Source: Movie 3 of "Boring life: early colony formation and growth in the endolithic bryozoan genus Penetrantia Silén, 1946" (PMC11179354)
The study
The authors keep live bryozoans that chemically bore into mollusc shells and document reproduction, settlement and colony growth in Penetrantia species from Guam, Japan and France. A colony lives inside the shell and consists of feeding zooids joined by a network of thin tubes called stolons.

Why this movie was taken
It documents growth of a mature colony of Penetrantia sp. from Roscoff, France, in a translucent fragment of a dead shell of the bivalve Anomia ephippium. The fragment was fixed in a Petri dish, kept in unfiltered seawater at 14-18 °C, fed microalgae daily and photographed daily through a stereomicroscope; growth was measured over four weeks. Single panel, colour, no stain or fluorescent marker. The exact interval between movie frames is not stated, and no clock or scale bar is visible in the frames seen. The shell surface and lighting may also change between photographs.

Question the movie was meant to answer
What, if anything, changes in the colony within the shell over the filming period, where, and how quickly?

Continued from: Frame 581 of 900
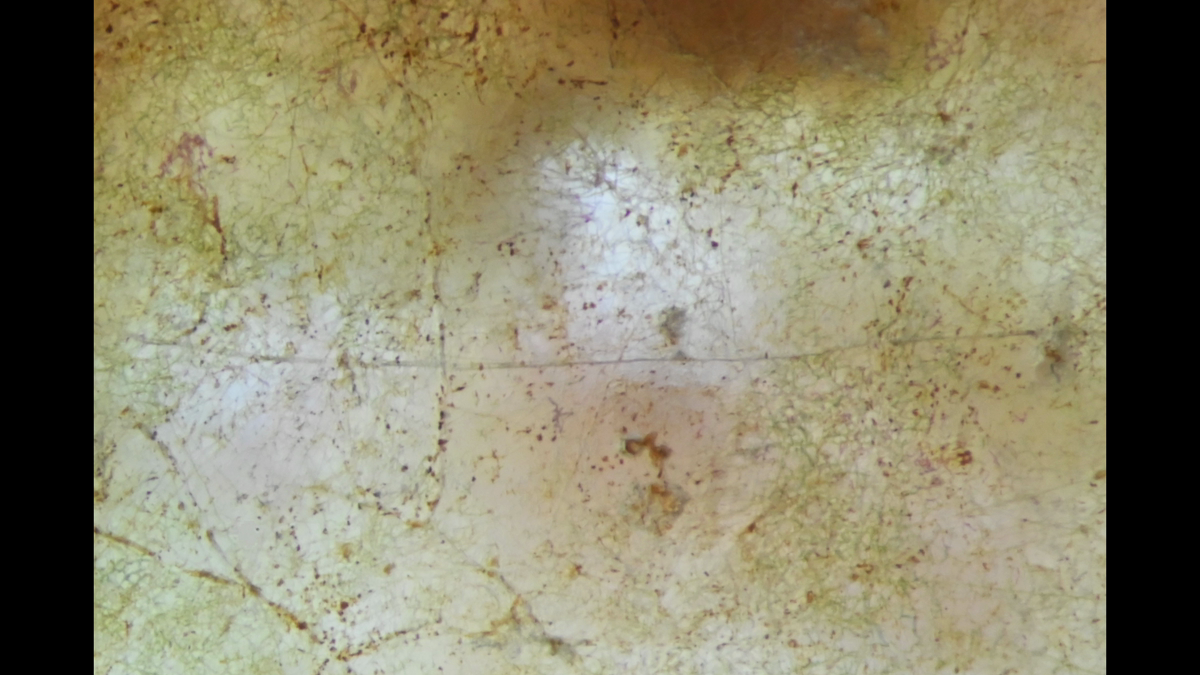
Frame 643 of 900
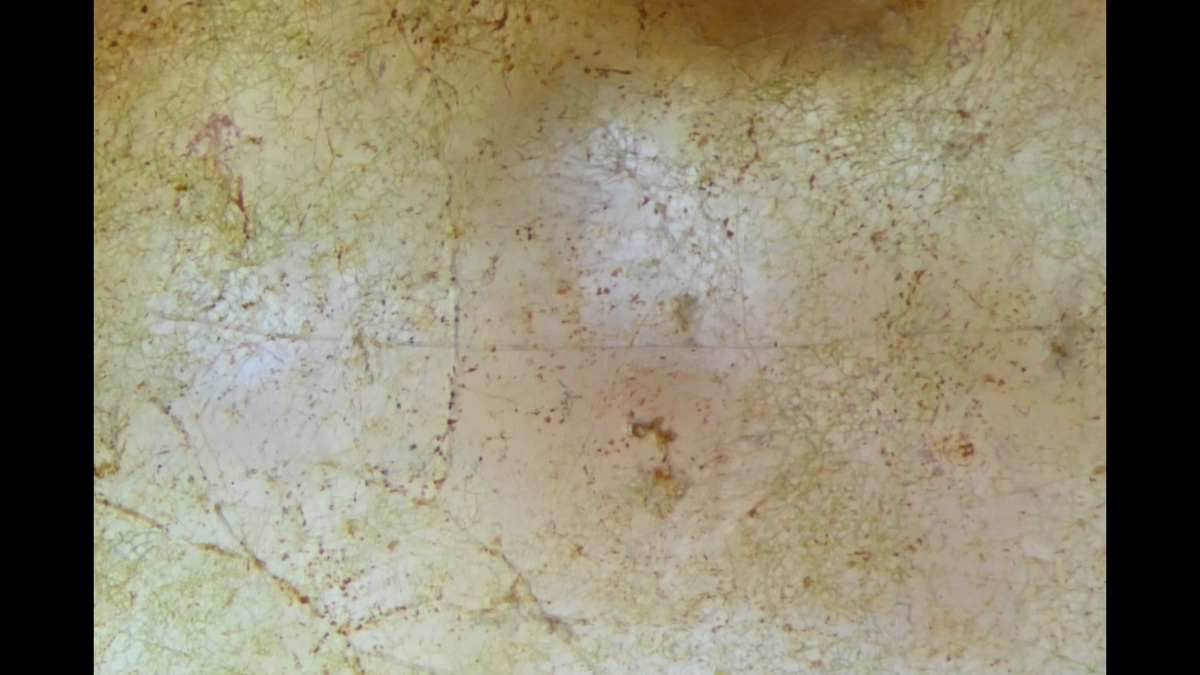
The stolon shows no measurable new boring over about two new photographs, probably two days. Beyond the irregular line, its faint distal trace ends at about the same distance from the crossing as before. The fragment has shifted, but shell not yet reached is still in view ahead of the trace, so a large advance should have been visible. The tip may be resting or slowing, or its newest part may be too thin or deep to resolve.

The outermost trace is now somewhat clearer and holds its place relative to the irregular line. That supports a structure fixed in the shell, most likely the stolon, though an aligned endolithic filament remains possible.

Behind the tip, the older stolon looks fainter along its middle but keeps its course, so this is probably focus or lighting rather than regression. The triangular swelling and both dark bodies stay beside it. The body farther back looks less bulky, perhaps because loose material has gone or focus has changed. Neither body reveals an orifice or lophophore, and no new branch or bud appears.

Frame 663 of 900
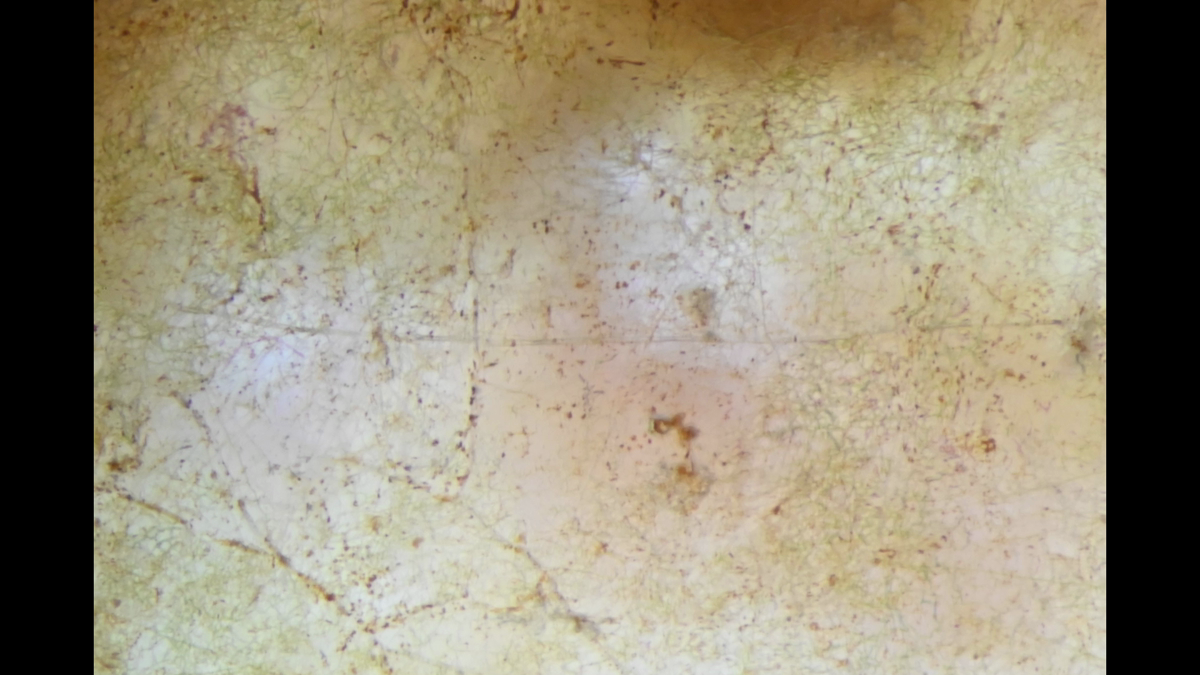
The stolon shows no measurable new boring across what amounts to one new photograph, probably a day. Once the fragment's shift is discounted, its distal trace still ends about as far beyond the irregular line as before, and shell without a visible stolon remains ahead, though other endoliths fill much of it. With the previous interval, that makes roughly three days without a resolvable advance. The tip may have slowed or paused, but this photograph is slightly softer around it, and a faint extension could be lost among the filaments.

Behind the tip, the older stolon's middle stretch is easier to follow again, which supports reading its earlier fading as optical rather than regression. The young zooid-like body near the pale patch looks broader and blunter, but this comes in a single step with softer focus and its dark area has not increased. It has held about the same size for many photographs, as expected once a zooid's chamber is cut. Neither body shows an orifice or lophophore, and no new branch is convincing.

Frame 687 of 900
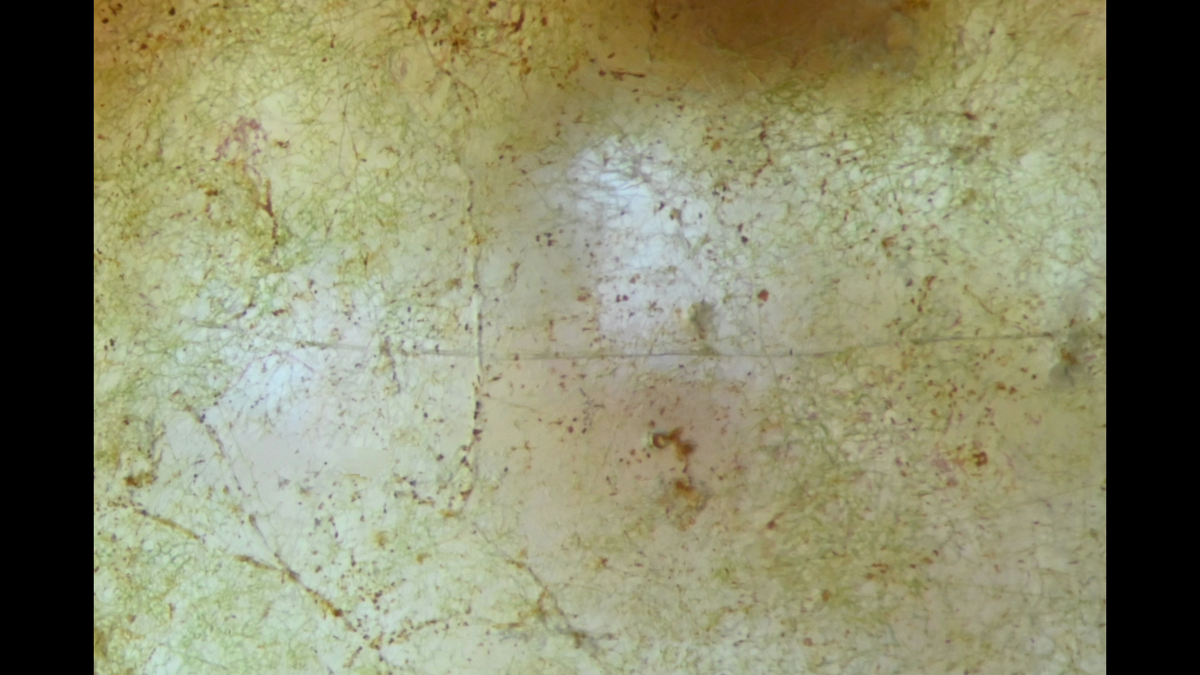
The stolon still shows no resolvable boring over what amounts to two new photographs, probably two days. Its distal trace ends about as far beyond the irregular line as before, although the newest photograph is sharper and shows that stretch as a more continuous thread. A thin, blurred extension is therefore a weaker explanation than in my last note. Roughly five days without measurable gain suggest that the tip has slowed or paused, perhaps because resources are limited or are going elsewhere in the colony, though an extension too deep to see remains possible.

Behind the tip, the dark body near the pale patch narrows again, so its earlier broadening was probably focus or trapped detritus, not an enlarging zooid. The body farther back looks larger and more diffuse, but shows no orifice or lophophore. I see no convincing branch.

A grey, elongated body appears away from the stolon in one photograph and is gone in the next, probably a visitor or loose particle. The green filaments look denser, but sharpness and lighting changed too, so algal growth is unproven.

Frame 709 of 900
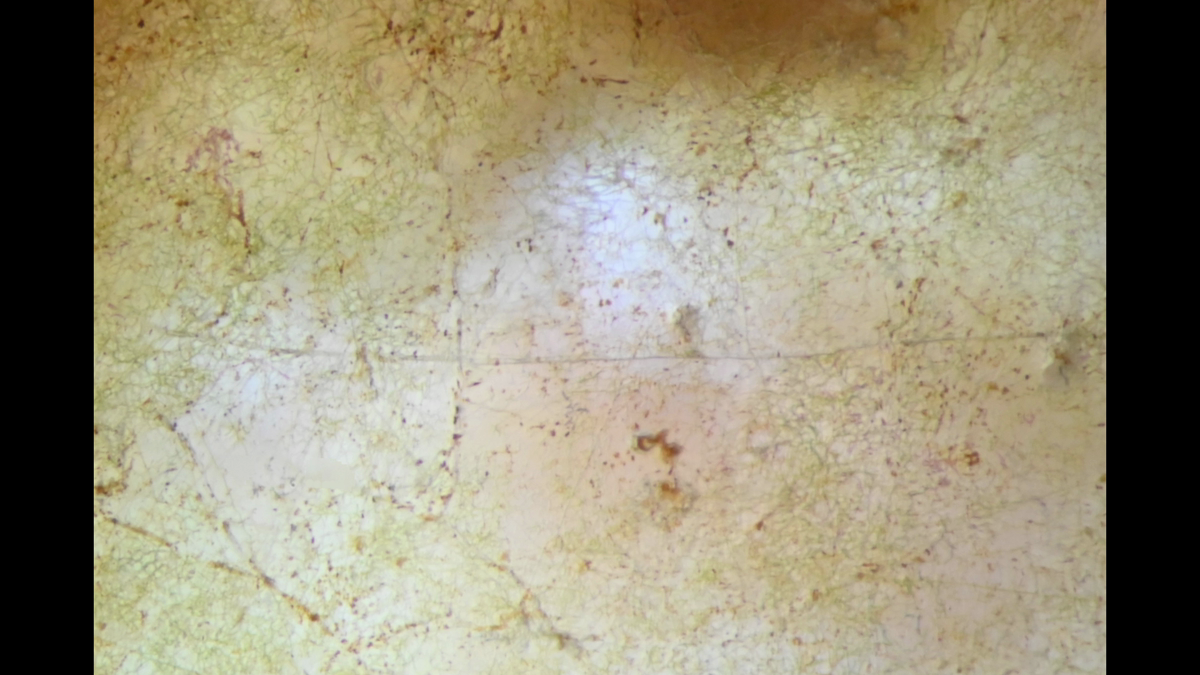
The stolon again shows no resolvable boring over one new photograph, probably a day. Its distal trace reaches very slightly farther past the irregular line, but fixed specks around it have spread apart by about the same small proportion, so a change in magnification or shell tilt explains the gain. Roughly six days without clear advance now favour a slowed or paused tip. However, the distal stretch is paler in this photograph, and a very short extension would be lost.

Behind the tip, the older stolon stays continuous, with no convincing branch or new zooid bud. The dark body farther back turns paler and more compact, reversing its earlier enlargement, which therefore probably reflected focus, lighting or trapped detritus rather than a growing zooid. The body near the pale patch keeps its place, and the triangular swelling beside it is fainter. Neither body shows an orifice or lophophore, so feeding by this part of the colony remains unseen.

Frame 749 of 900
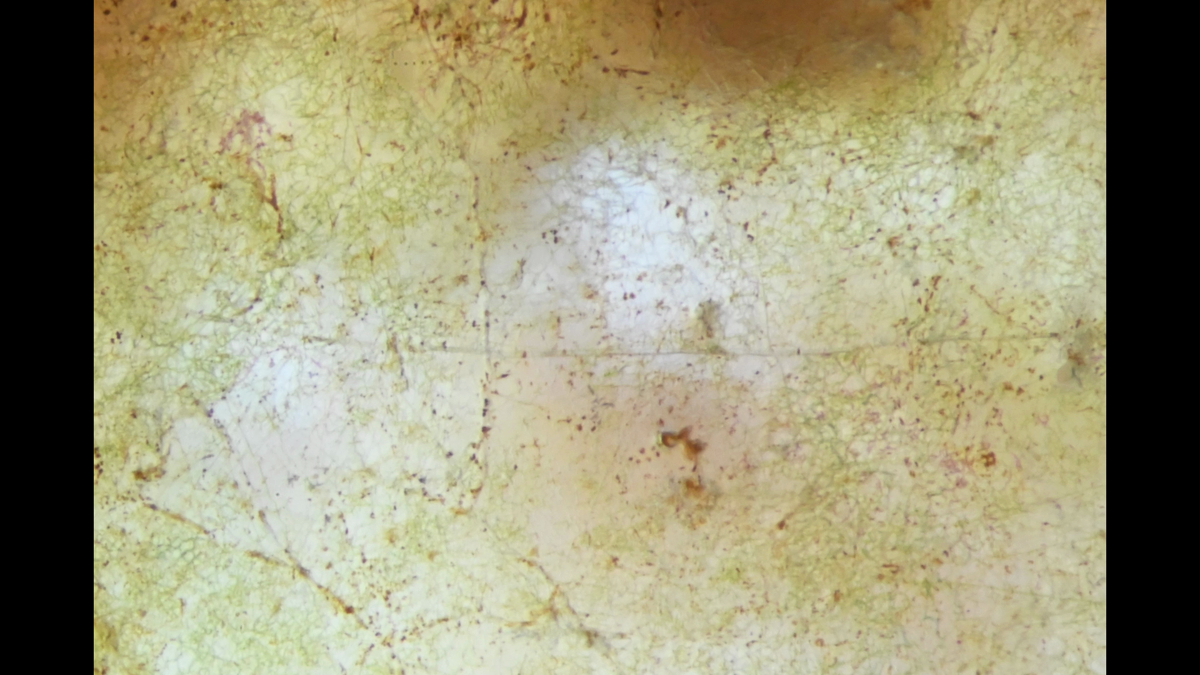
The stolon shows no resolvable boring over one new photograph, probably a day, bringing the stretch without clear advance to roughly a week. Beyond the irregular line, its last distinct dark stretch keeps its distance from the crossing once the fragment's shift is discounted. The faint trace farther out is harder to separate from neighbouring filaments, so a short extension could be missed; a slowed or paused tip is possible, but so is one hidden among filaments.

Behind the tip, the older stolon keeps its course but pales in places, most likely from lighting, since its bodies stay beside it. The larger body farther back turns darker and more diffuse, undoing its last change. No branch, orifice or lophophore is convincing.

Green filaments now spread over the triangular swelling and the stolon beside it, darkening that spot while neighbouring stretches of shell hardly change. Such a local increase points to real algal growth, even though the overall greener look also follows the illumination. A row of small dark dots appears far from the stolon, perhaps a settled algal chain.

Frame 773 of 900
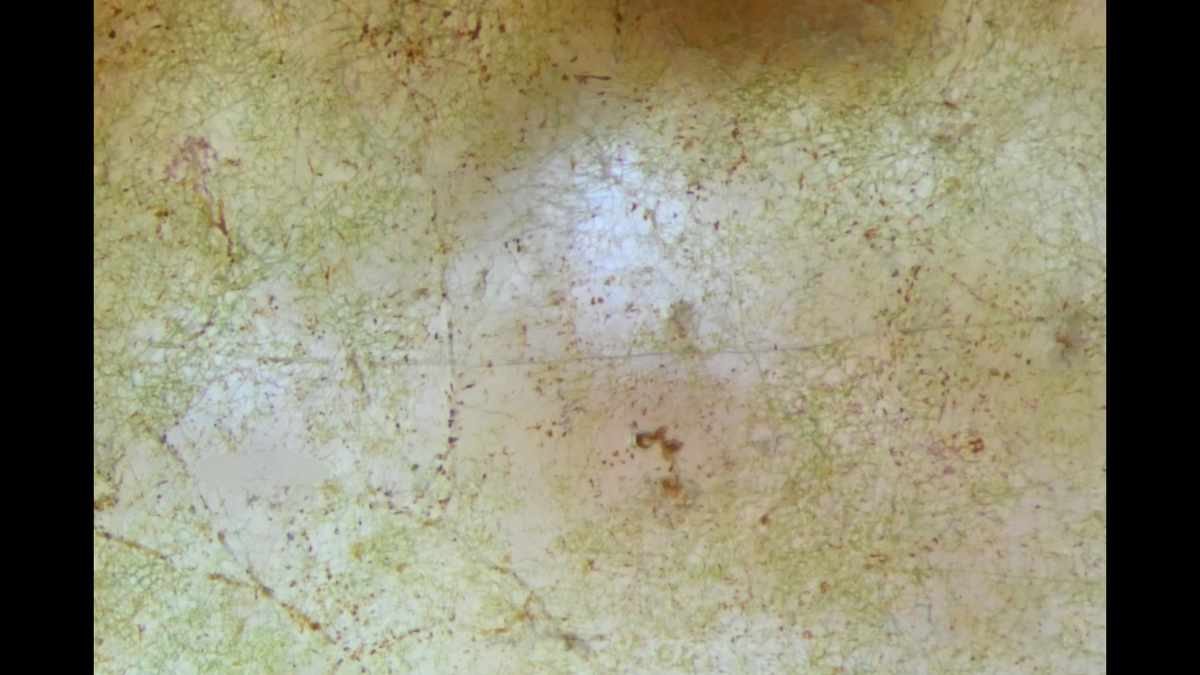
The stolon's tip probably remains slowed or paused, with no resolvable boring over two new photographs, or about two days. That makes roughly nine days without clear advance. Beyond the irregular line, the faint outer trace is easier to follow again, but it ends about as far from the crossing as it did before that period, and unbored shell remains ahead. Its recent fading was therefore optical rather than stolon regression.

Behind the tip, the older stolon keeps its course. The dark body near the pale patch looks rounder and the one farther back paler, but both stay beside the thread and show no orifice or lophophore, so neither zooid growth nor feeding is established. No new branch is convincing.

The row of dots is reduced and then lost beside an unnaturally smooth patch; image retouching now seems likelier than the algal chain I suggested. A similar smooth oval below the distal stolon should not be read as a new zooid cavity.

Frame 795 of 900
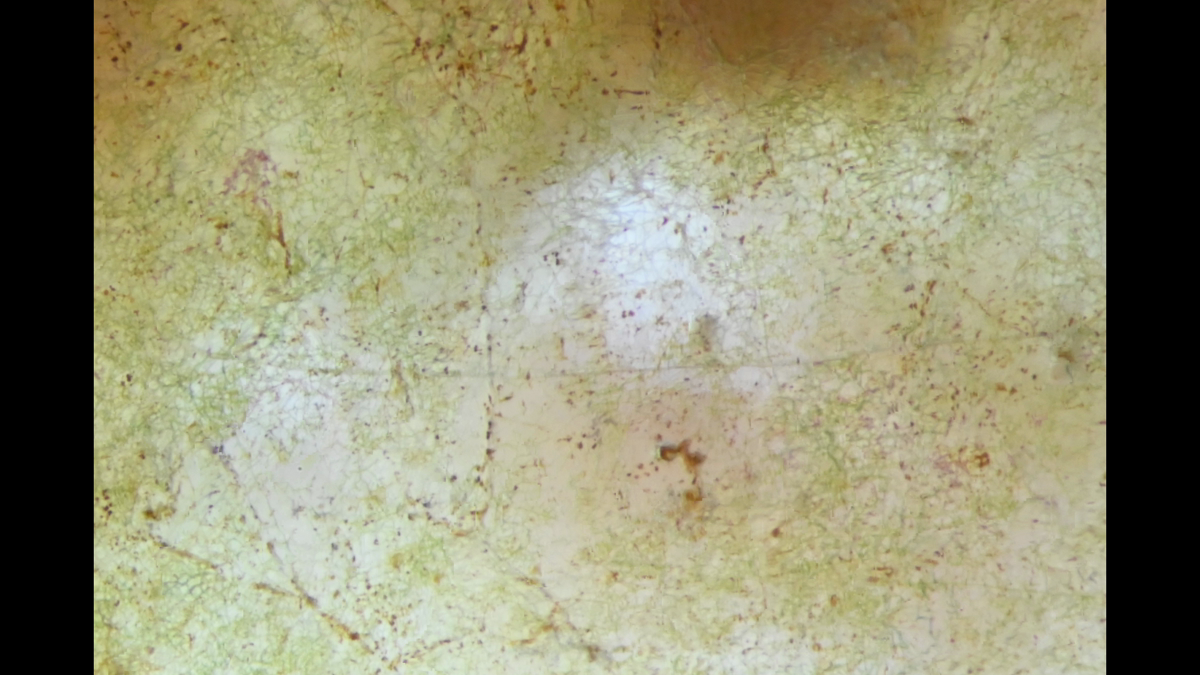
The stolon's tip probably stays slowed or paused: one new photograph, about a day, shows no resolvable boring, making roughly ten days without clear advance. The last distinct stretch sits slightly nearer the irregular line, but fixed specks have drawn together by a similar proportion, so a tilt or magnification change explains this, not retraction. The fainter trace beyond it cannot be followed now, so a short extension there would be missed.

Behind the tip, the older stolon pales along most of its length at once while keeping its course. Tissue dying back would more likely spread from one place, so focus or lighting is the better explanation. Both dark bodies keep their places beside the thread. The one farther back looks paler and smaller, again without the steady enlargement expected of a developing zooid. No branch, orifice or lophophore is convincing.

Normal shell texture replaces the smooth oval below the distal stolon, supporting the reading that it was retouching rather than a zooid cavity.

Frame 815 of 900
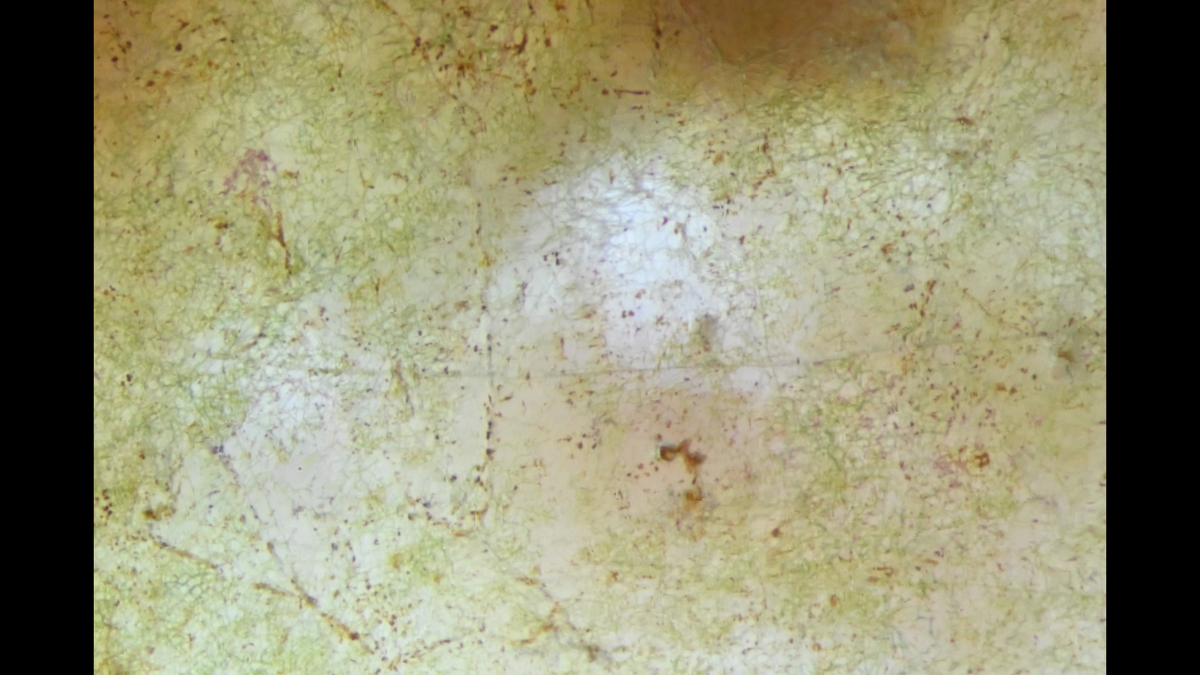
The colony shows no change here, and this tells us nothing about whether the tip is resting: the stolon, both dark bodies and even the finest neighbouring filaments match the previous frame in place, tone and sharpness. A live shell community photographed a day later would differ at least slightly in focus, lighting or loose debris, so this is almost certainly the same photograph held on screen. No colony time has passed, and the stretch without resolvable boring stays at roughly ten days.

The slowed or paused tip therefore remains a probable reading, neither strengthened nor weakened. The outer trace past the irregular line still cannot be followed, so a short extension there is not excluded. No branch, orifice or lophophore appears along the older stolon.

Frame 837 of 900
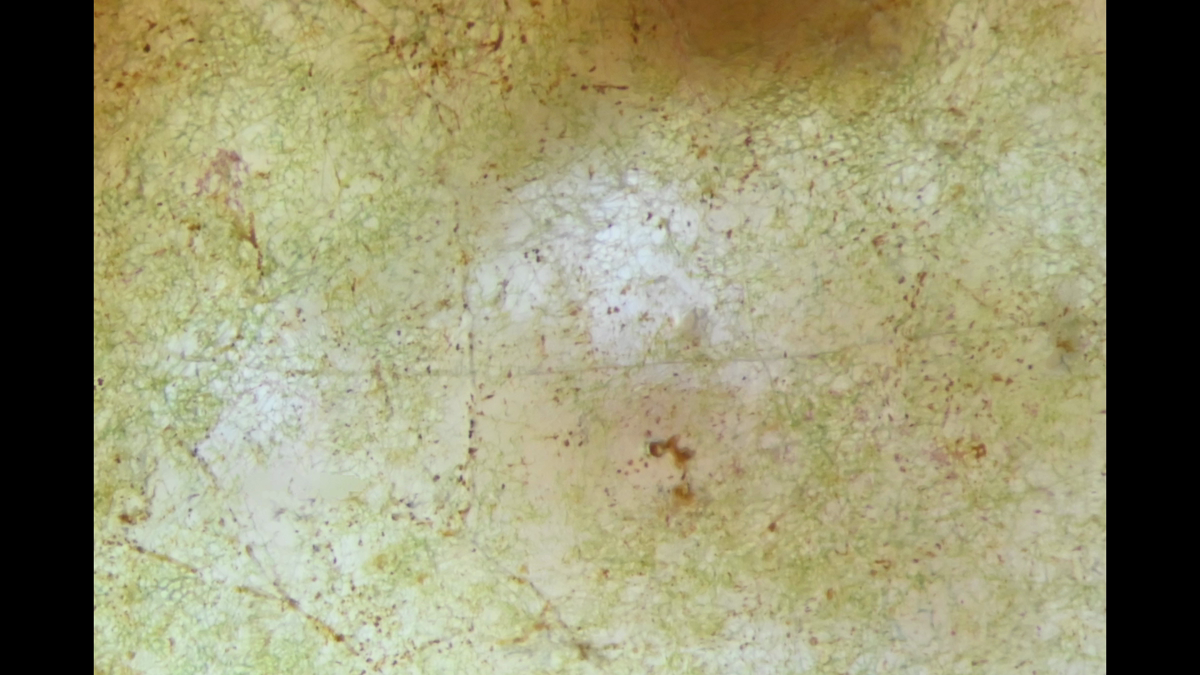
The stolon's visible end does not move over two new photographs, so its tip may still be slowed or paused. In the latest one the thread is darker and more continuous where it crosses the irregular line, and a faint trace with a short grey streak can be followed on nearly the same heading. The streak sits about as far from the crossing as before, once the fragment's shift is discounted. It was already faintly present, so my last notes overstated the loss of this outer stretch. That makes about twelve photographs without a resolvable advance, though dense filaments around the end could hide a thin extension.

Behind the tip, the older stolon regains contrast along its whole length, supporting focus or lighting rather than tissue loss. The zooid-like body near the pale patch changes: part of its dark area is replaced by a smooth, pale patch with a curved edge. This could be the zooid breaking through the shell surface and forming its opening, but retouching would also look smooth. The larger body farther back turns browner. No lophophore or branch is convincing. The smooth patch reappearing below the distal stolon looks like retouching, not a cavity.

